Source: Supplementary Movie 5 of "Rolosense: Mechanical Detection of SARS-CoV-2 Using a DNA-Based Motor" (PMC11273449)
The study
The authors coat 5 µm beads with DNA strands and virus-binding aptamers, place them on a gold-coated chip carrying complementary RNA and the same aptamers, and add RNase H, an enzyme that cuts RNA paired with DNA. Bead displacement is the readout, compared with and without virus.

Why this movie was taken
It is the no-virus sample of the smartphone readout test. Beads and chip carry aptamer 3 (against SARS-CoV-2 spike S1); the beads were diluted in artificial saliva without virus, and filming follows RNase H addition. There are no cells. A single bright-field view through a smartphone (iPhone 13) on a 10× Cellscope, with no fluorescent marker; the small round objects are the beads. The printed clock runs from 00:00 to 15:00 (minutes:seconds), one frame every 5 s. The white bar is an unlabelled scale bar; bead diameter is 5 µm. "lapseit.com" is an app watermark. The movie number is inferred from file order.

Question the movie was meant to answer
What do the beads do over 15 min without virus, and can a smartphone record it?

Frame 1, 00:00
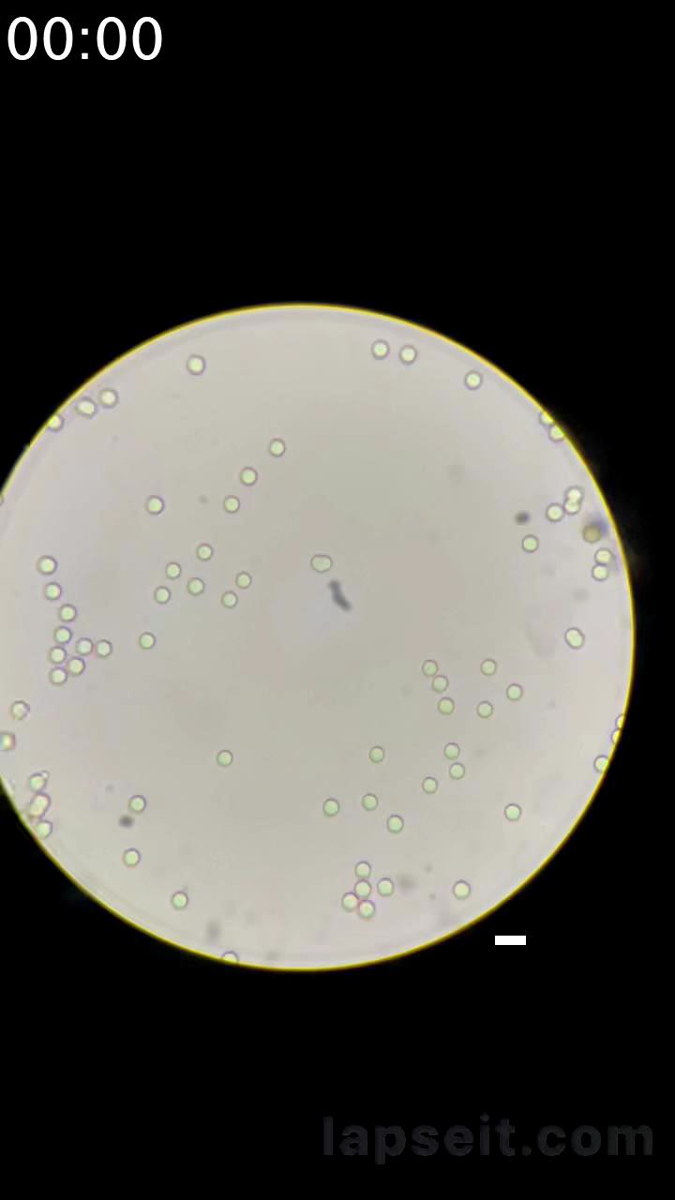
Each bead is a DNA-powered motor. Millions of DNA strands can coat a 5 µm bead (about 7 million in a related assay, PMC12670994), and those at its base pair with RNA on the chip, holding it down through many weak links at once. RNase H cuts only the RNA in those DNA-RNA duplexes, so the bead loses its footing where it has already bound, while its freed DNA can pair with intact RNA alongside. In related motors this burnt-bridge cycle makes the bead roll, biased away from the track it has consumed. Aptamer 3 on both surfaces adds a brake: a virion carrying many spikes could bridge bead and chip with links RNase H cannot cut and the motor cannot break (PMC11273450). With no virus in this saliva, that brake should be missing, so the movie tests whether the motors run freely, and whether saliva itself or aptamer-surface sticking stalls them.

At 00:00 about sixty beads lie scattered across the chip, mostly single, with a few touching pairs and small groups. Their similarly sharp outlines place most near one focal plane, as expected for beads resting on the chip and probably tethered by duplexes, although settled, unbound beads would look the same. One near the lower-left edge carries a tiny fleck on its rim, a natural mark of its rotation. The enzyme is already present, but one frame cannot show whether rolling has begun.

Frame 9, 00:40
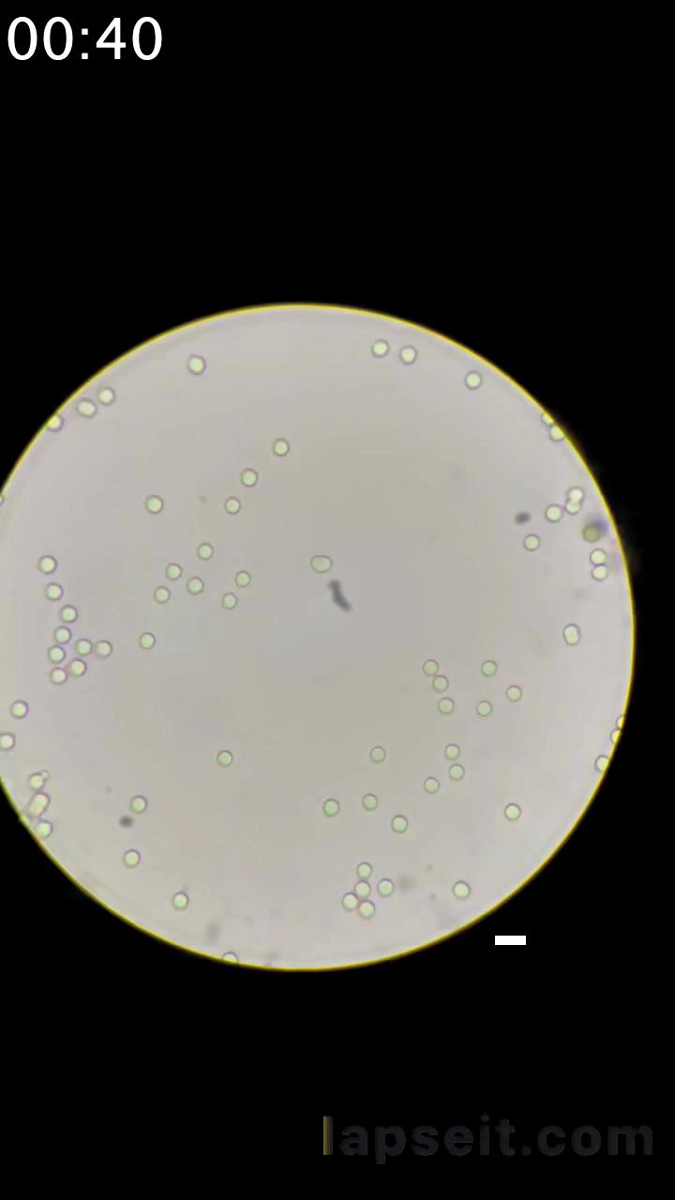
Most beads are firmly restrained by the chip, and a few are already loose. Over 40 s the typical bead moves only about 0.3 µm, whereas a free 5 µm bead near a surface in watery medium should wander about 2 µm. This favours multivalent tethering over mere settling, though nonspecific sticking would also restrain them. Whether the restrained beads wobble about fixed points or creep slowly cannot be told from such small steps.

A single bead in the upper field and one in the lower field each move a little over 1 µm in the same direction. Near the right edge, an elongated particle turns its axis and shifts about as far roughly the opposite way, and the touching pair rocks about its contact as one of its beads slides about 1.5 µm, so these are probably loosely anchored. Opposing directions, and beads that do not move at all, argue against stage drift. These steps are too short to separate rolling from tethered wobble; continued net travel would.

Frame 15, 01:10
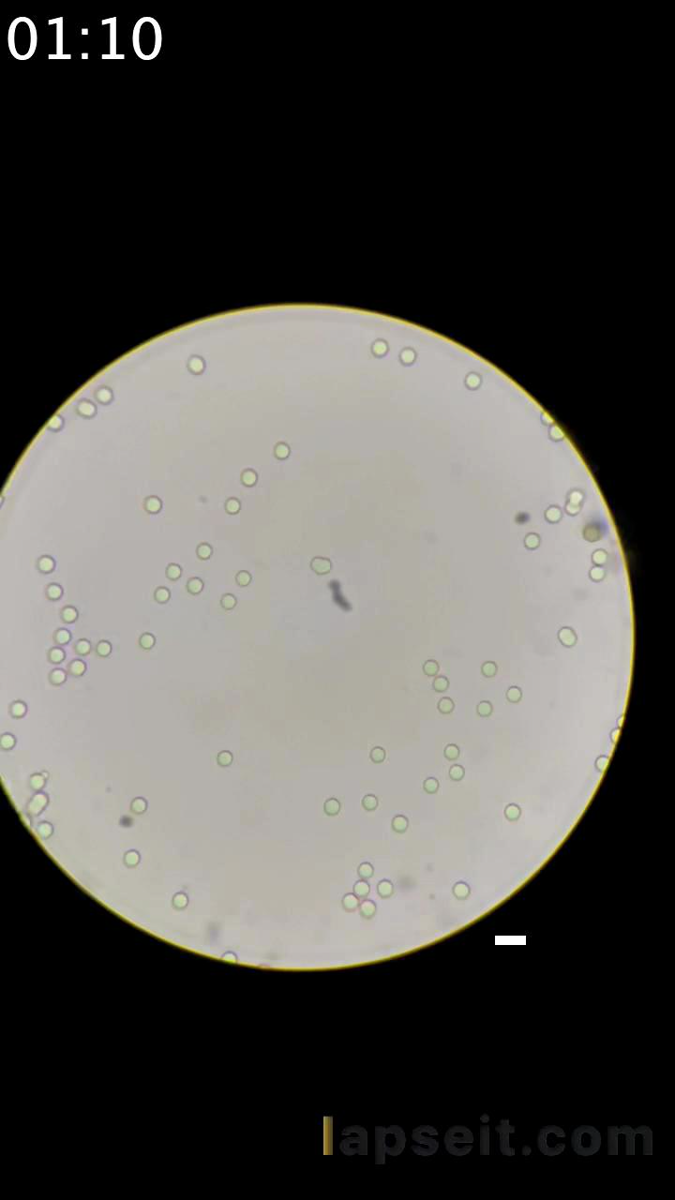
A few motors now make net progress while most stay closely restrained, so loosening differs from bead to bead; burnt-bridge motion is not yet proven. The clearest traveller is the elongated particle near the right edge. Its outline is only about a fifth longer than wide, too short for two whole 5 µm beads lying side by side, so it is probably a misshapen or partly fused bead. It turns its long axis first, then from about 00:55 creeps roughly 1.5-2 µm inward, broadly across that axis. A fused bead could still roll on its sides, but thermal wandering on very few duplexes would cover this distance as easily.

A single bead in the upper field shifts about 1 µm toward the lower field in small steps, mostly the same way. Such steady travel hints at biased rolling rather than wobble, but diffusion of a weakly held bead could do the same in 30 s. The touching pair at the right edge only pivots slightly. Neighbouring beads barely move, which excludes stage drift but not a gentle push felt only by the loosest beads; the still beads may simply retain more duplexes, or be stuck nonspecifically.

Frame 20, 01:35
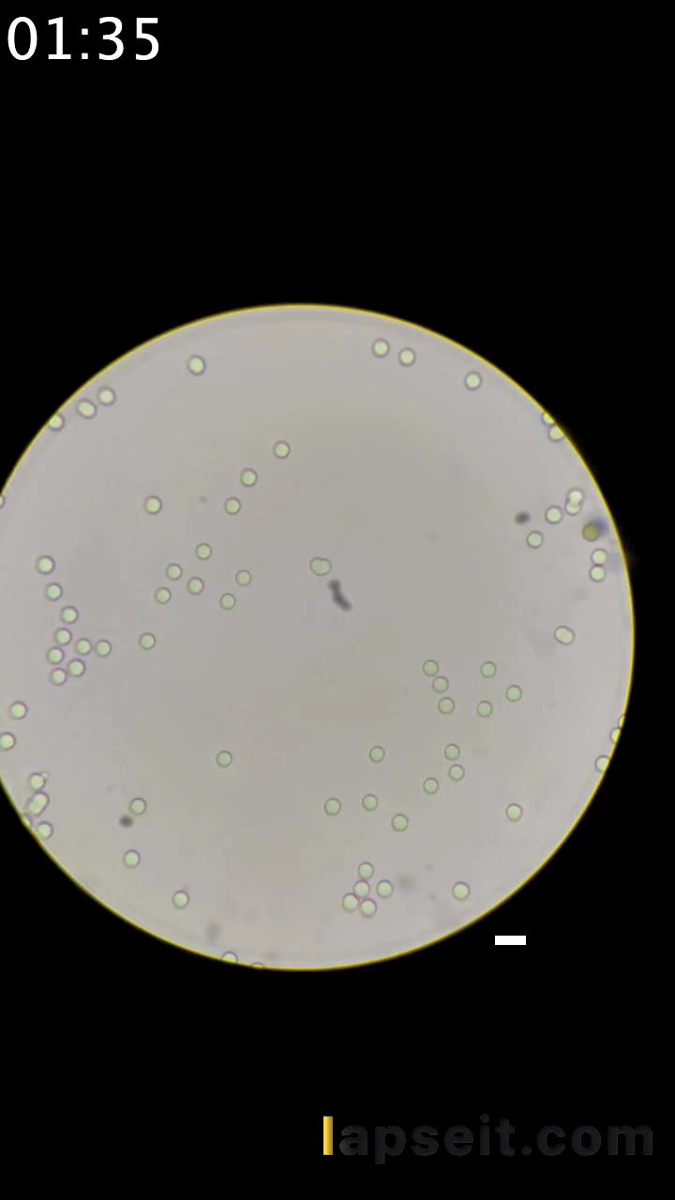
Most motors remain closely restrained 95 s into the film, while the few loose beads shift about 1 µm or less. The elongated particle near the right edge swings its long axis toward the horizontal by about 01:20, then moves roughly 1 µm inward, mostly in the last few seconds. This step runs closer to along its new axis than across it, unlike its previous one, so no preferred rolling direction shows. A free particle of this size would also turn by some tens of degrees in half a minute, so the swings need no pivot at one end; they suggest that very few duplexes hold it.

A single bead in the upper right moves about 1 µm toward its neighbours, and one at the upper left shifts slightly toward the centre. Their differing directions show no common current yet, and the still beads around them exclude stage drift. Whether the holdouts are slow to lose duplexes or nonspecifically stuck remains open.

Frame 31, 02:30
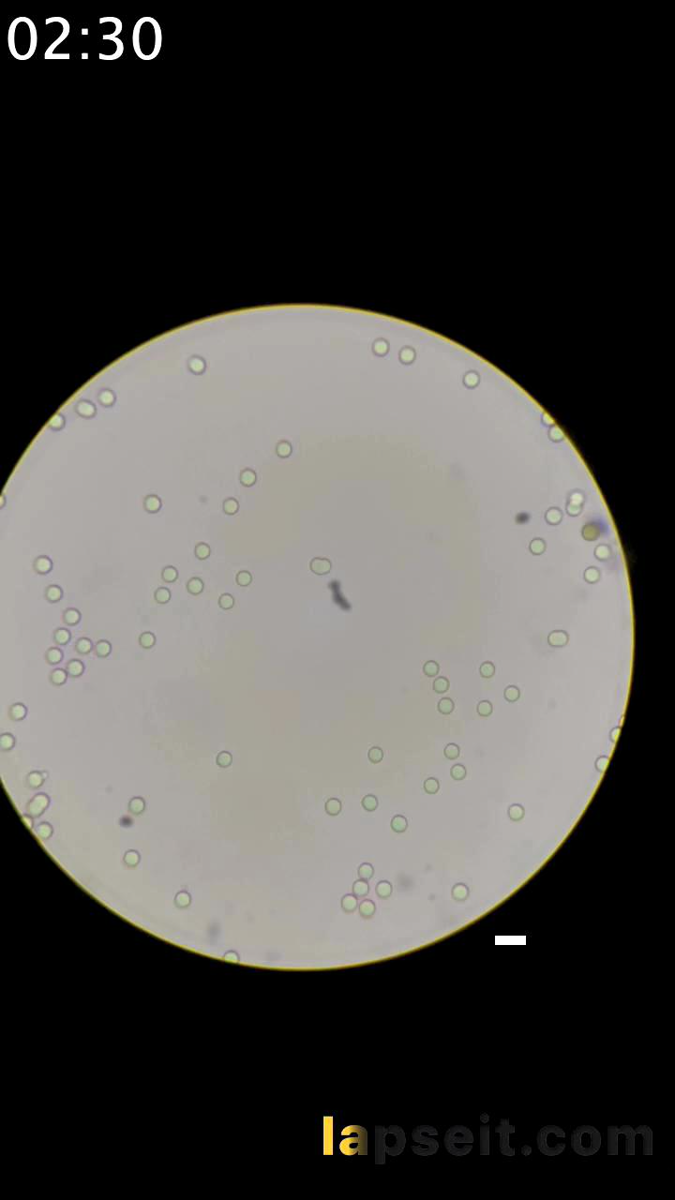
The loose motors keep wandering while most others inch along, and the typical pace is about 0.4 µm per minute, unchanged since the first minute. RNase H is therefore not visibly freeing the population step by step. The touching pair at the right edge comes apart: a gap opens by about 01:55 and widens to roughly half a bead diameter as one bead shifts inward and its partner outward. The two were therefore not locked together, and their earlier rocking was probably two weakly held beads jostling. With no virus here, spike bridges between them are not expected.

The elongated particle advances another 2 µm or so inward in short steps. Its axis first tilts steeply, then swings back to horizontal by 02:20. Such reversible turning fits thermal motion of a particle with few or no remaining links, and the repeated inward steps could be burnt-bridge bias or chance.

A single bead in the upper right barely moves until about 02:10, then travels nearly 2 µm away from its neighbours, perhaps as strong links are lost. Free diffusion could also cover these distances, so direction over longer times remains the better test.

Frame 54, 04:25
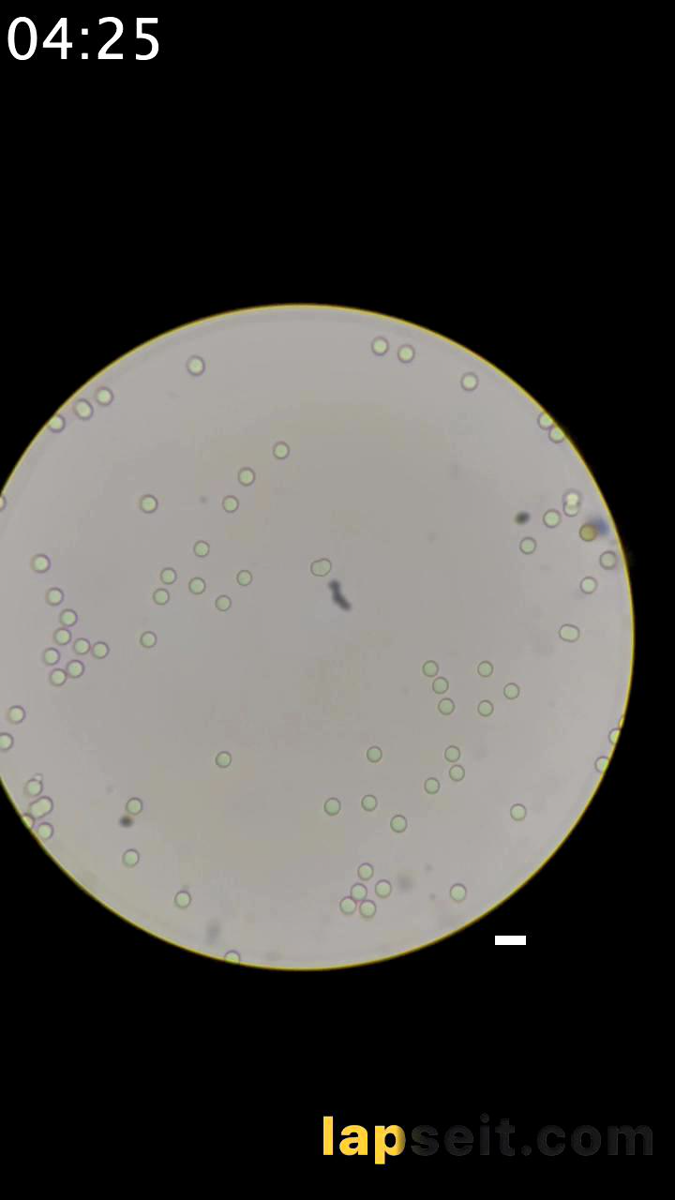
The loose motors keep travelling, but one now turns back, which weakens the case for burnt-bridge bias. The elongated particle near the right edge creeps about 3-4 µm outward, reversing its earlier inward progress. A motor that had consumed the RNA behind it should tend to avoid that ground. Incomplete cutting, a parallel path over intact RNA, or thermal wandering with few links could explain the return.

The upper-right single heads about 3 µm away from the edge, mostly before 03:30, then slows. Both beads of the separated pair move about 3 µm, chiefly toward the lower field, and end slightly farther apart, so nothing visibly holds them together. A lower-left edge bead also shifts about 2.5 µm toward the lower field, starting around 03:20. The fleck on its rim swings around the outline as it goes, so this bead swivels about an upright axis. Several loose beads sharing a direction could mean a gentle push.

Most others move less than 1 µm in 115 s, far below free diffusion. They still travel farther than over shorter intervals, so they are slowed rather than pinned: by duplexes that break and re-form, or by weak sticking.

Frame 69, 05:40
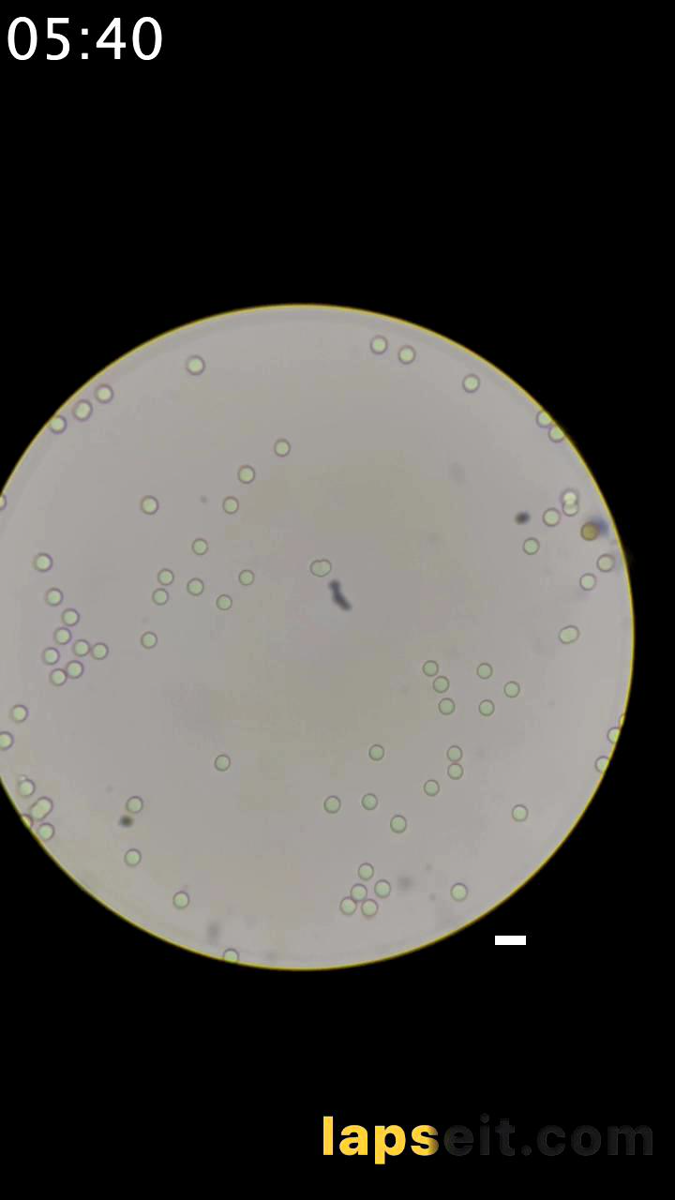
The motors spend this interval jostling more than travelling, as expected if most still hold several duplexes. The typical bead moves about 0.5 µm in 75 s, whereas a free 5 µm bead near a surface should wander roughly 3 µm, so they remain restrained even without virus.

The farthest traveller, the single bead at the lower-left edge, shifts about 2 µm outward, and its fleck swings a further part-turn round its rim. The fleck stays on the outline rather than passing across the bead's face, so the visible turning is swivelling, not simple rolling. The elongated particle near the right edge slips nearly 2 µm outward by 04:45, returns, and tilts its long axis, ending almost where it began; that is wandering rather than a directed run. The upper-right single drifts back about 1 µm toward the edge, and the two beads that separated near the right edge now draw about 1.5 µm closer. These reversals further weaken the case for steady burnt-bridge bias, although motors in related work do change direction.

So far small steps alone would not diagnose virus: slow cutting or nonspecific sticking could also cause them.

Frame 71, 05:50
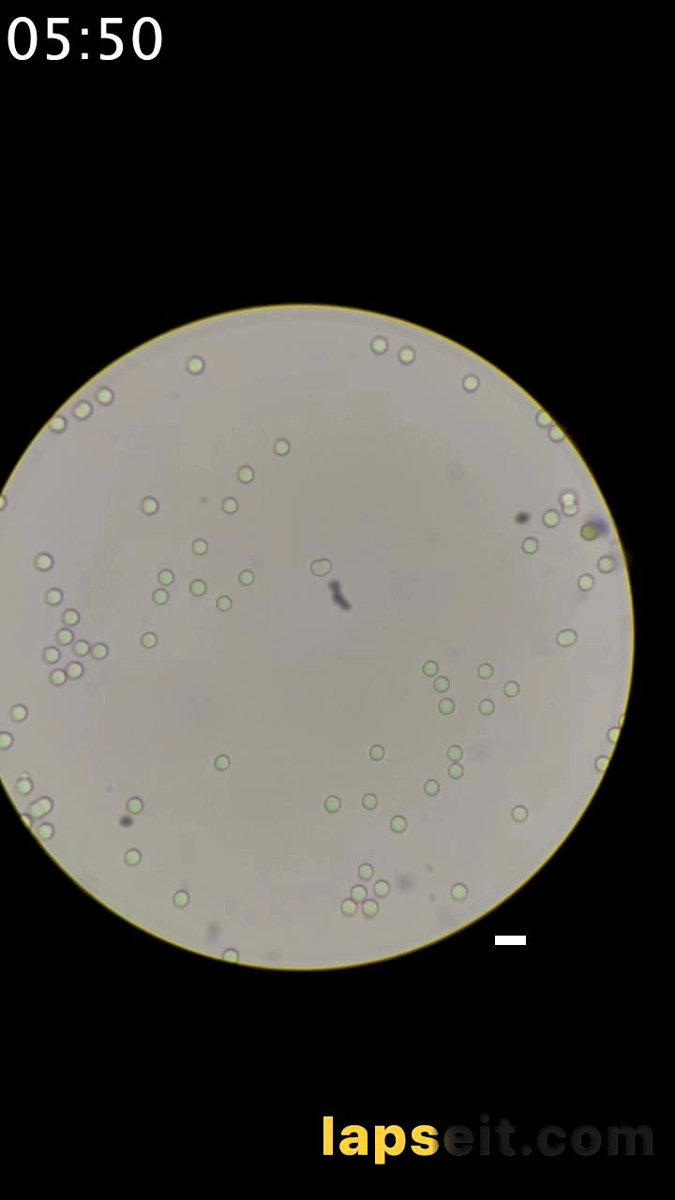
Most motors hardly move over these 10 s, while the loosest particle takes another step. The elongated particle near the right edge swings its long axis toward horizontal while sliding slightly toward the lower field and inward, about 1 µm in all. A free particle of its size could turn and shift this much in 10 s, so the step needs neither a pivot nor a fresh cut.

A second elongated particle, near the centre and similarly shaped with a notch in its outline, hardly moves or turns. Shape therefore does not decide mobility; the number of links under each particle, or local sticking, probably matters more. The two separated beads at the right edge shift well under 1 µm each and move slightly apart again, undoing part of their recent approach. Such back-and-forth suggests loosely held wandering rather than attraction or sustained rolling.

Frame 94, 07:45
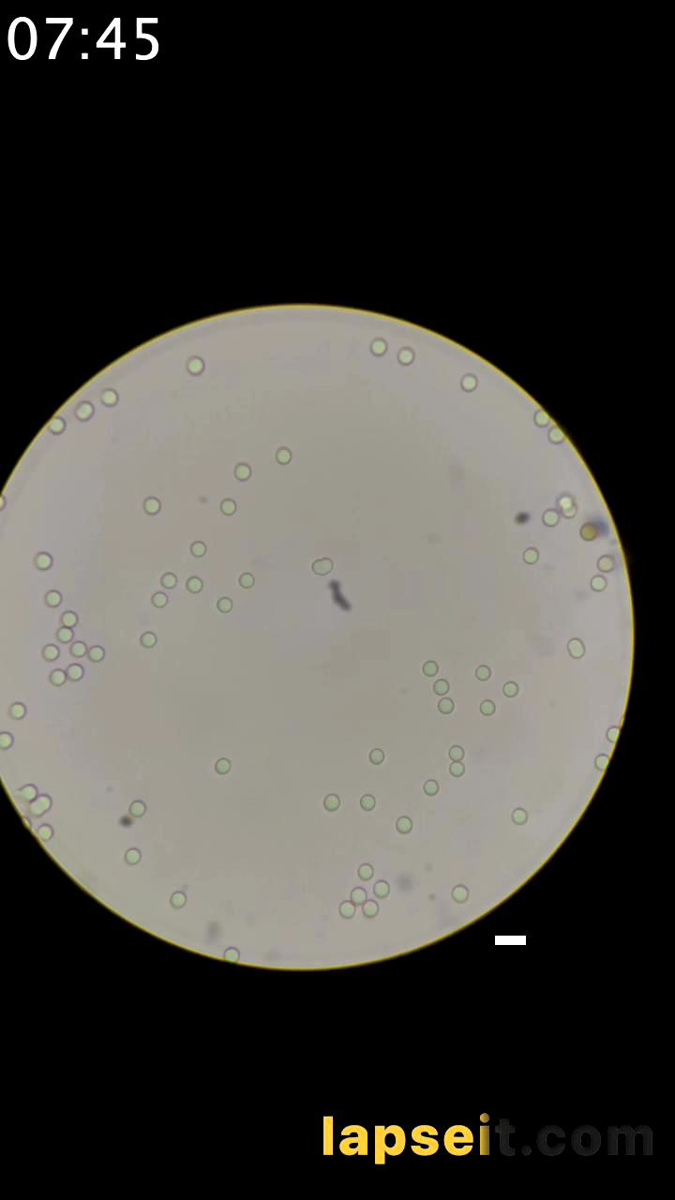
The same few loose motors do nearly all the travelling, so local anchorage still seems to decide which beads move. The elongated particle near the right edge barely moves until about 06:50. It then swings its long axis close to vertical and slides outward and toward the lower field, about 4 µm in all, before pausing. This undoes its last inward step, so rolling on newly reached RNA and thermal wandering on few duplexes both remain possible.

The inner bead of the separated pair moves steadily outward about 4 µm while its partner hardly shifts, nearly closing the gap. Chance wandering is enough to explain this, without any attraction. The upper-right single moves about 3 µm toward the lower field. A bead in the upper field travels nearly as far the same way, mostly before 06:50, then stops, perhaps on intact footholds. At the lower-left edge, the bead with the fleck moves about 2.5 µm back and comes to rest against a neighbouring doublet.

None of these distances clearly exceeds free diffusion over 115 s, but all of them run outward or toward the lower field, or both, so a weak common push on loose beads becomes possible. Most neighbours, at about 1 µm or less, fall well short of free diffusion.

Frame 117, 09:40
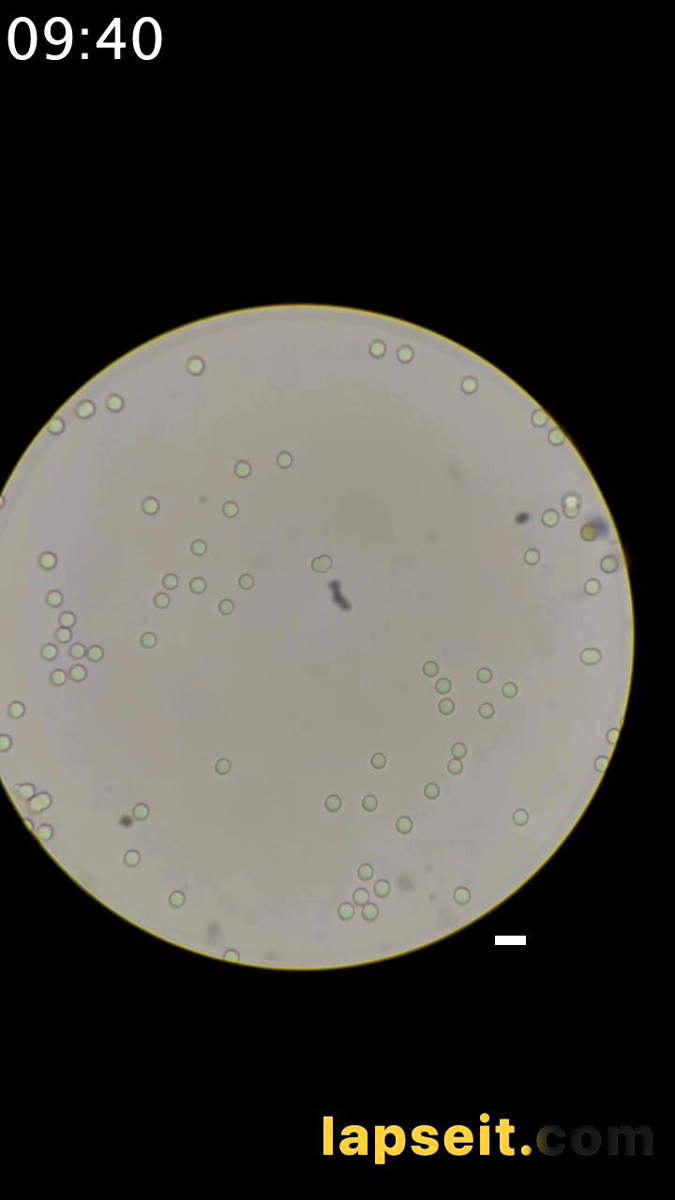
One loose motor now gives the best hint so far of persistent travel, while most beads creep about 1 µm or less nearly ten minutes into the film. The elongated particle near the right edge swings its long axis from near vertical to horizontal by about 08:25, covering roughly half its distance by then. It then creeps farther outward, for about 5 µm in all. Added to its previous outward slide, the run reaches some 9 µm since 05:50, about twice what its own rapid jitter would typically carry it. Its small steps are as large along its axis as across it, so it jitters like a nearly free particle carrying a slow bias rather than rolling in one preferred way. Burnt-bridge bias, a gentle current or a slight tilt of the chip could supply that bias, and one run picked from dozens of beads could still be chance.

The inner bead of the separated pair drifts back inward about 2 µm, reopening the gap, so nothing binds it to its partner and any shared push is weak beside thermal motion. An upper-left bead shifts about 2.5 µm toward the centre. Retained duplexes or weak nonspecific sticking still slow the rest without virus.

